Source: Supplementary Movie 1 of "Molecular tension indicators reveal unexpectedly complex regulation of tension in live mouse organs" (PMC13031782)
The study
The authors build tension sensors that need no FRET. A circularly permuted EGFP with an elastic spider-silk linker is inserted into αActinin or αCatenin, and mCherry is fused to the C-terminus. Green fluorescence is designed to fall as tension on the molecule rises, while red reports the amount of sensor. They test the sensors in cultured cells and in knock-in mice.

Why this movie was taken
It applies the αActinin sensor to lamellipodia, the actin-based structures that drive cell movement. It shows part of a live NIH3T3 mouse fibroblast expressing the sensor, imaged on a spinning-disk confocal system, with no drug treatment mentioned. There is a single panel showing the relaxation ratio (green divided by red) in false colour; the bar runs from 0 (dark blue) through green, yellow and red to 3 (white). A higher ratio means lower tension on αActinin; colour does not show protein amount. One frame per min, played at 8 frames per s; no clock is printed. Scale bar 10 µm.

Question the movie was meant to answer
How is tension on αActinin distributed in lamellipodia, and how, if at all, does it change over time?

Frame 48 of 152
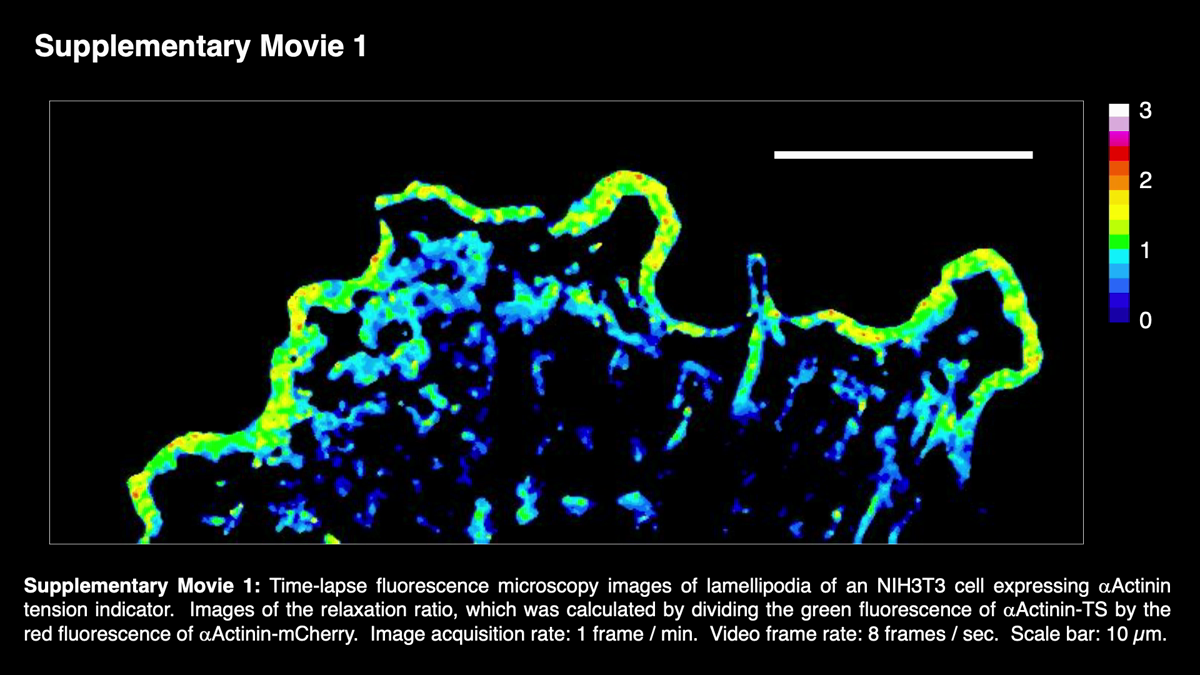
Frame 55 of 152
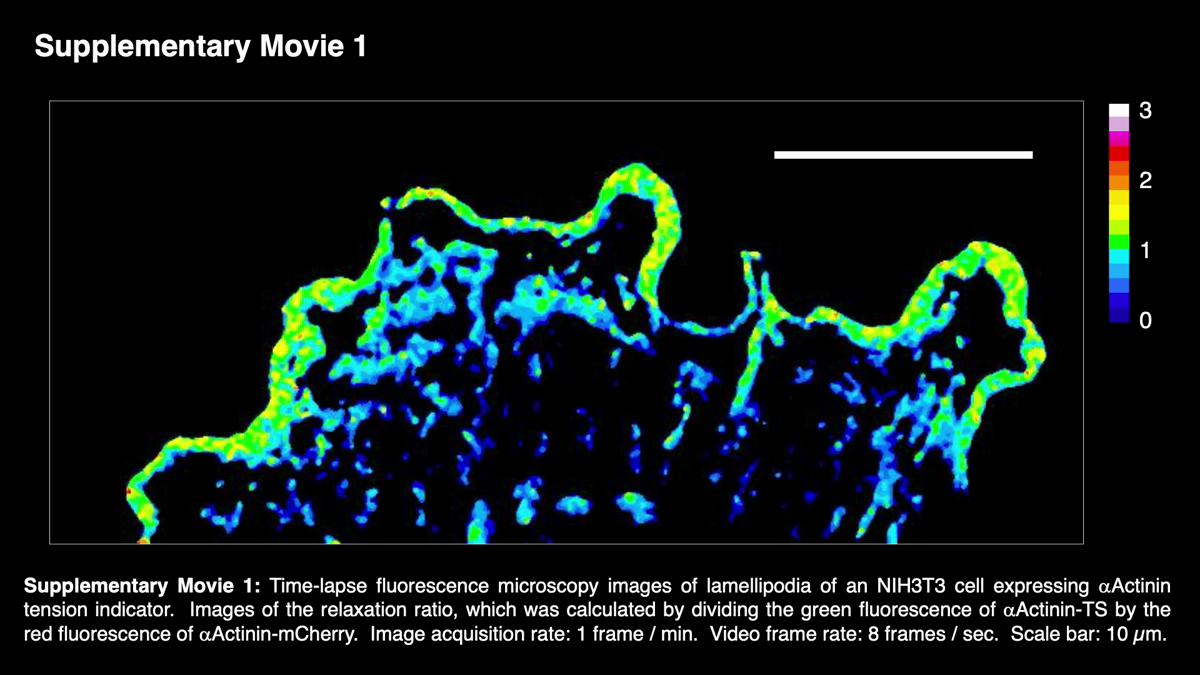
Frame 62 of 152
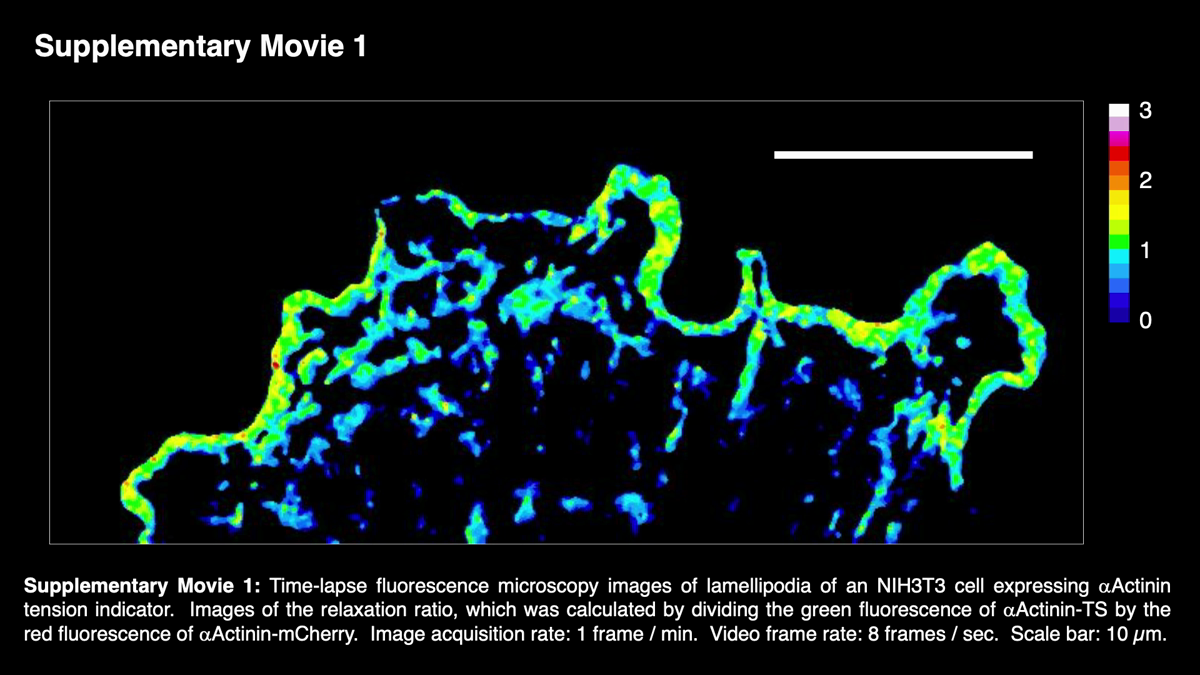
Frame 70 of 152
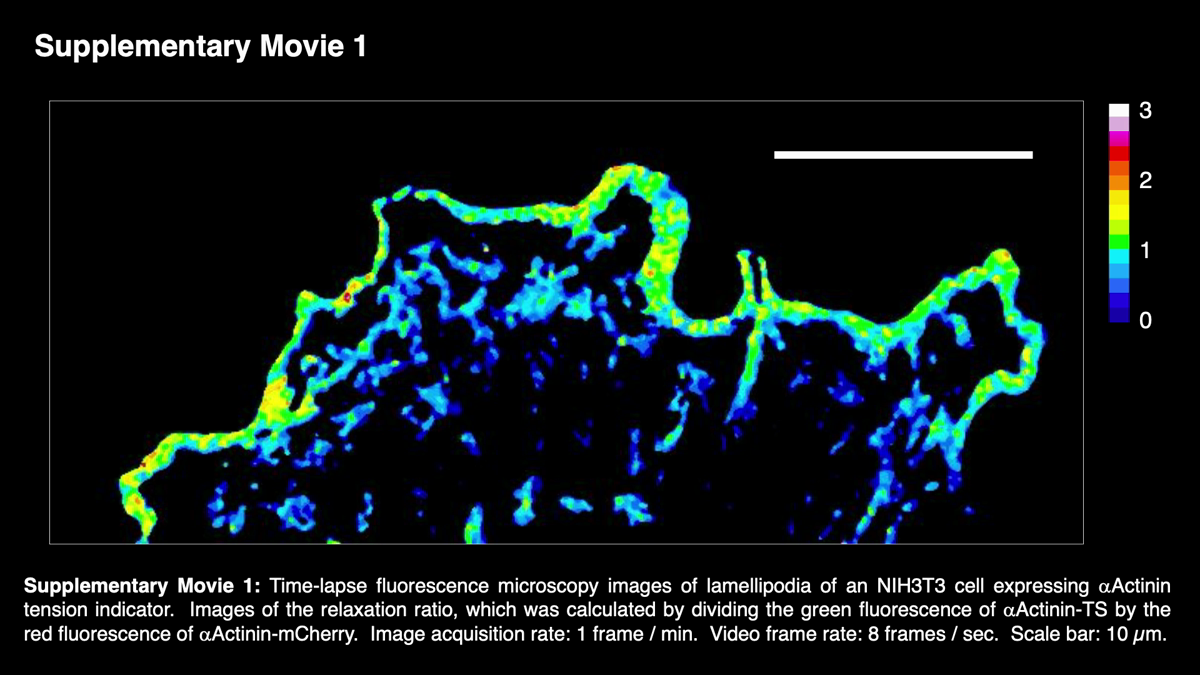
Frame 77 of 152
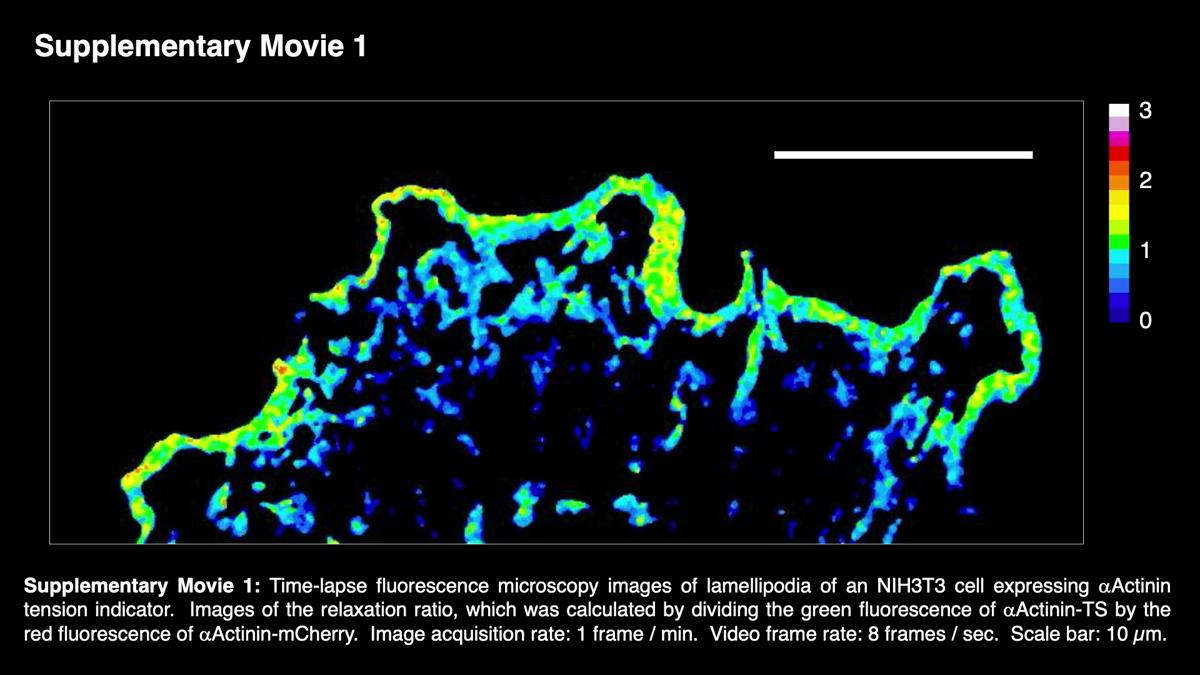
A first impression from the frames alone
A slack αActinin strip peels off the flank rim and stays slack inside the cell just before the flank retracts. Frames: an inner strand parallel to the left flank rim is partly attached at frames 54-59. By frames 62-67 it is a separate curved strip a fraction of a µm to about 1 µm inside the rim. It reads about 1 to 1.5, like the rim and unlike most neighbouring interior αActinin below 1. By frame 70 the strip has gone or merged, the rim has narrowed and the flank has slipped back. My notes do not describe this. Inference: slackness may travel with a piece of network for minutes rather than depend only on distance from the edge. The strip could be an old front left behind, a rim delaminating from its adhesions, or a ruffle folding back. Any of these would be an exception to the margin-slack, interior-loaded rule and a possible early sign of retraction.

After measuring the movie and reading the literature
Strip splits from cell edge, slowly cools
In one event in one fibroblast, a strip of a crosslinking protein separated from the cell edge, drifted inward over about five minutes and faded from near-edge to interior colour, but the display cannot show that it was mechanically slack, and such strips did not in general predict retraction.

The tests that would decide slackness (raw green and red channels, a tension-insensitive sensor, z-stacks) cannot be run on this movie. What follows is one event in one cell.

The strip is visible. The movie has 31 distinct images repeated to fill 152 frames, so the event covers six acquisitions, about five minutes. The left-flank rim starts broad, up to 1.5 µm. A gap opens along its inner side, the outer rim thins to about 0.8 µm and the inner part becomes a curved strip. Its centre goes from 1.2 to 1.6 µm behind the edge and drifts about 0.5 µm inward in the laboratory frame. It is not gone by frame 70: a loop or strand remains to frames 74-80. The flank slips back about 0.4 µm and largely recovers by frames 81-84.

The strip's ratio is about 1.0 for six acquisitions, between matched rim (1.13) and interior (about 0.8), then 0.81 and 0.88. It is the warmest comparable window in the same image in 5 of 6 acquisitions and second in the other, and stays warm for longer than any other window measured. The cutoff for that last count was chosen afterwards, and 2-9% of other window-times match individual values. The excess is about one colour step.

Whether this is low tension cannot be told. Displayed values fall at feature borders in Movie 1 and also in Movie 2, which shows the inverse ratio; true reciprocals cannot both do so. The authors cite visualisation normalisation for their shared 0-3 scale, and their protocol calls pixel maps qualitative. Their edge heat map spans only about 0.92-1.04. Some ratio information survives, since filopodium colours partly invert.

Retraction prediction is not supported. The flank did retract after the split, but over 290 left-rim window-times a warm second strand shows no association with later movement (Spearman 0.06, null -0.07 to 0.08). Strong doubling is rare (4 window-times, at least 3 from this event), so power is low.

The simplest biology is the rear of a broad lamellipodium left behind as an arc or rearward ruffle; this is inferred. Inward handover of lamellipodial actin and retracting ruffles are known. The paper neither describes nor plots the strip, and the supplement passages read do not mention it. An arc keeping an edge-like tension state for minutes would be new; I give it 12%.

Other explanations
Rivals overlap, so the percentages need not sum to 100.
1. Display or threshold effect. About 50% that the gap is partly a dim stretch dropped to black; about 15% that the whole finding is only this. For: Fig. 3B merge shows signal in the cell interior where the ratio panel is black; border and width dependence; the protocol paper treats pixel maps as qualitative and warns of low-signal and misregistration artefacts. Against: coherent inward motion, and excess over width-matched interior. The same paper says no masking was used, which does not match the black areas seen.
2. Dorsal ruffle or fold: about 30%, inside the best-explanation family. For: rearward motion, loop shape. Against: nothing decisive; untested without z.
3. Truly relaxed αActinin in a detached piece: about 15%. For: top 2-9% of window-times, and 7 consecutive warm acquisitions versus at most 2 elsewhere. Against: windows with 0.97-1.14 occur elsewhere without the flank strip, window 9 averages 0.94 over six acquisitions, the leading-edge heat map spans only about 0.92-1.04 while the movie spans 0-3, and the sensor control is absent.
4. Early sign of retraction: about 5%. In 290 window-times of the left rim, warm second-strand fraction versus movement over the next 2 acquisitions gives Spearman 0.06, inside the time-shift null (-0.07 to 0.08). Retractions occur without strong doubling (windows 8-9) and doublings without later retraction (windows 2, 6, 7). In favour: only 4 window-times have fraction >0.5, 2 of 4 precede retraction >0.15 µm, but at least 3 of these 4 are this same flank event; low power.

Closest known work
Nearest opened: PMC2535565 (Alexandrova et al. 2008; passages). Same: cycles of lamellipodium protrusion and lamellum advance in spreading fibroblasts, with discussion of transverse arcs inherited from lamellipodia and periodic lamellipodial contractions. Differs: faster flow, no tension readout on αActinin. What is left as new: only the ratio history of one separated strip.
PMC12752515 (passages opened): retracting lamellipodial ruffles in MDA-MB-231 cells; same edge behaviour, no tension sensor.
PMC13652716 (Bio-protocol 2026; passages opened): protocol for these sensors; ratio maps qualitative; no strip in passages read.
PMC8553091 (search result only, not opened): model producing arcs from lamellipodial network.
Recalled, not found in searches: Burnette 2011 and Giannone 2007, on arcs or waves released at edge retraction; leads only, untested.

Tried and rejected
First contour detection caught the panel frame; discarded and fixed in a check. First run of the ridge analysis gave no text output; repeated in a check. Component labelling could not isolate the strip, so ridge and window measures were used. Contours near the right lobe and the upper-left gap are unreliable, so statistics use the left part and displacements above 1.2 µm were dropped. Retraction prediction was tested and not supported. Drift of the whole image was rejected for the strip because strip and rim move differently. Movie 2 served as an inverse-ratio check; against a pure-brightness reading, colours along the filopodium do partly invert relative to Fig. 3E.

